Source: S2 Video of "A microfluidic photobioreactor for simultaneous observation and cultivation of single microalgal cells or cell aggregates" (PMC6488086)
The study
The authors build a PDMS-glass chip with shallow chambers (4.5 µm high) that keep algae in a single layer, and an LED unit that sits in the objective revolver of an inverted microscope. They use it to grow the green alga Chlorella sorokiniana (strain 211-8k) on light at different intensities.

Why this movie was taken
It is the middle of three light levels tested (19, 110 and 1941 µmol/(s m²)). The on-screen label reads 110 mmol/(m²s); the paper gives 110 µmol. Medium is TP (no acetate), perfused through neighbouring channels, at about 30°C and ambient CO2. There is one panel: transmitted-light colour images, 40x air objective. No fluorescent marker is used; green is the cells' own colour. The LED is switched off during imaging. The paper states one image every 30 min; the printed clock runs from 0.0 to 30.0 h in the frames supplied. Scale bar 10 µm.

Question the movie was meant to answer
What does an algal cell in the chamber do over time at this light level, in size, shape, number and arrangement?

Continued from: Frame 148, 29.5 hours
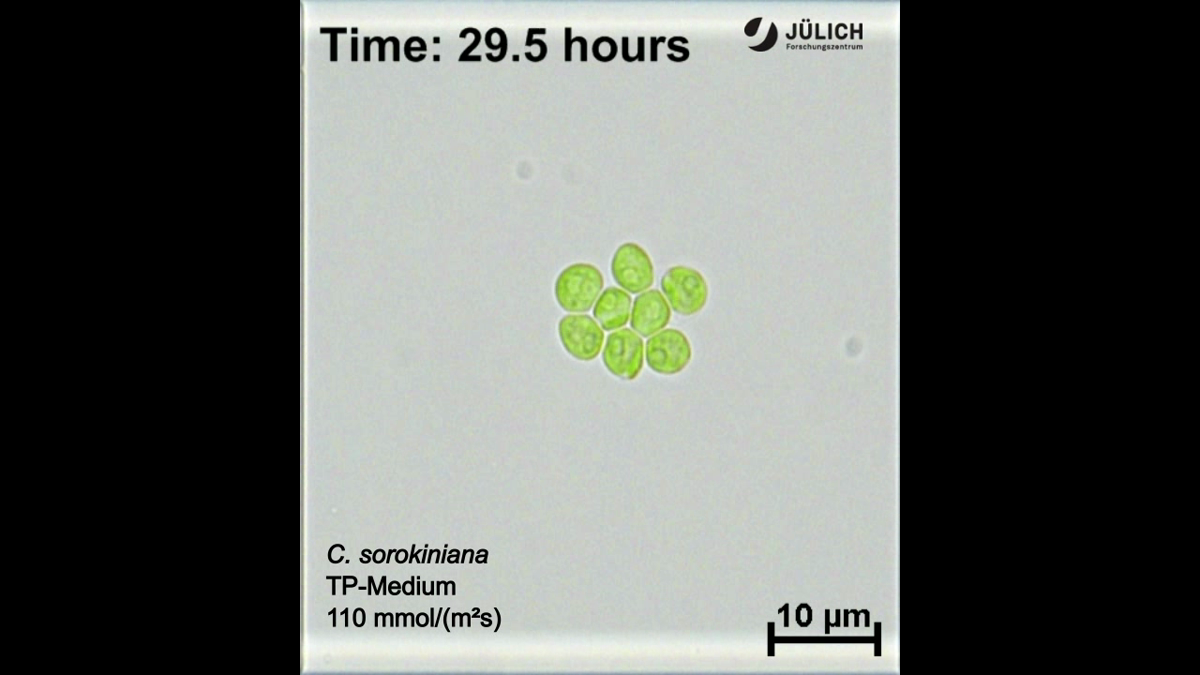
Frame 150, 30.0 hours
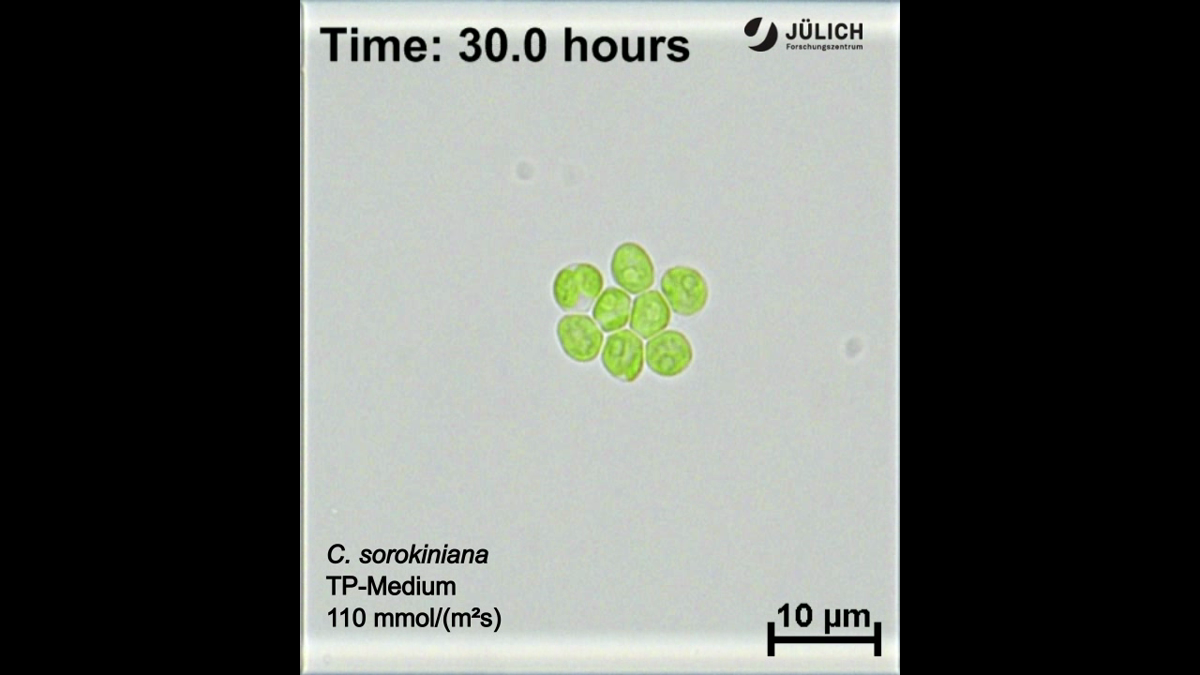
The eight autospores remain in their growth phase, but the largest now shows its chlorophyll as two lobes joined by a waist, with a clear gap at one end and a larger one at the other. It was almost uniformly filled half an hour ago. A roll exposing the opening of a folded plastid could do this at once, and its interior spots changed too. Early plastid division is also possible, and the speed doesn't exclude it, since the founder's touching lobes parted within half an hour. At about 4.4 µm the cell is well below the founder's 6 µm at division, but size alone is a weak guide: in the companion movie at lower light, a cell divided at about 5 µm. I lean slightly toward a roll.

The notched cell's notch has nearly closed while its pyrenoid-like body hardly moved, restoring some support for plastid expansion, though a tilt remains possible. In the next outer cell, that body has moved further around the edge.

Growth is barely resolvable, perhaps 2-3% in width. The movie ends with one cell become eight and a second generation still enlarging; its own fission remains unproven.

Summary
A single *Chlorella* cell used light and CO2 to grow many-fold inside one wall, then divided by multiple fission. From 0 to 17.5 h it widened steadily from 3.1 to about 6.4 µm while its chloroplast enlarged; widening slowed but continued through fission, to about 6.7 µm at 20.0 h. A pyrenoid-like body and dense chlorophyll formed a polarised interior, and from 5.0 to 16.0 h the contents turned as a block through about one full revolution, in bursts of the same sense. Above about 4.5 µm the chamber probably flattened the cell.

Partitioning was rapid: two chlorophyll bodies at 17.5 h, four at 18.0 h and a ring of about eight by 19.5 h, still inside the mother wall. The pyrenoid-like body was lost from view by 18.0 h. The wall opened between 20.0 and 20.5 h and most of the eight small autospores spilled out to one side; two more left the persistent envelope by 24.0 h, leaving one in it. Nuclear division and new walls were not resolved.

The daughters' chlorophyll spread into their clear poles by 23.0 h. They then enlarged, the largest reaching about 4.4 µm at 30.0 h, without proven division.

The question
At this light level the cell stays round and roughly doubles in width over about 17 h, produces eight autospores in one reproductive event, and its daughters begin the cycle again. They start wedge-shaped, round up as they grow, and stay as a single-layer cluster, the central pair becoming angular through contact.

The movie answers this clearly for size, shape, number and arrangement of this one lineage: 0.0, 9.0 and 14.5 h show growth, 17.5-20.5 h fission and release, and 23.0-30.0 h regrowth. It answers only partly how division proceeds internally. The companion movies, one founder each, fit a light effect: four daughters by 29.5 h at 19 µmol/(s m²), and about sixteen by 14.5 h at 1941. Growth before fission differed greatly, but the first split to release took only about 2-3.5 h in all three. In the related Parachlorella kessleri, stronger light likewise gives more daughters (PMC8232753). Single lineages cannot establish typical numbers; that needs replicates.

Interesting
1. Each daughter began smaller than the founder, with roughly two thirds of its volume or less, yet with about the same chlorophyll absorbance. The mother's flattened volume rose about seven- to eightfold and its pigment absorbance about the same, so both nearly match eight daughters; some of the mother's volume was probably fluid and space between them. The count is certain, the camera-based absorbance approximate. Shifting light at different times and counting daughters across many cells would test when the number is set.

2. Clear poles filled with paler chlorophyll within about 2.5 h of release, in staggered order. In one cell the pigment spread by a third while thinning in proportion, so existing plastid probably expanded around the cytoplasm, while the brood's total pigment rose by 25-30%. I am moderately confident, because rolling could mimic the first part. Three-dimensional chlorophyll fluorescence, with a wall stain to track orientation, would separate these.

3. The founder's plastid looked two-lobed by 12.0-13.5 h, hours before visible separation, and one 4.4 µm daughter looks two-lobed at 30.0 h. Plastid division may begin well before fission, but confidence is low: a folded plastid looks similar, and in the views I checked of both companion movies the plastid looked like one mass until shortly before it split. Imaging a tagged plastid-division protein such as FtsZ alongside a nuclear marker, and filming beyond 30 h, would test it.

4. The founder turned one way through a full revolution, and one daughter later turned a full revolution the other way. The turning is measured; its cause is unknown. Tracking beads beside the cells and a wall mark would show whether flow, contact or movement of the protoplast inside its wall drives it.

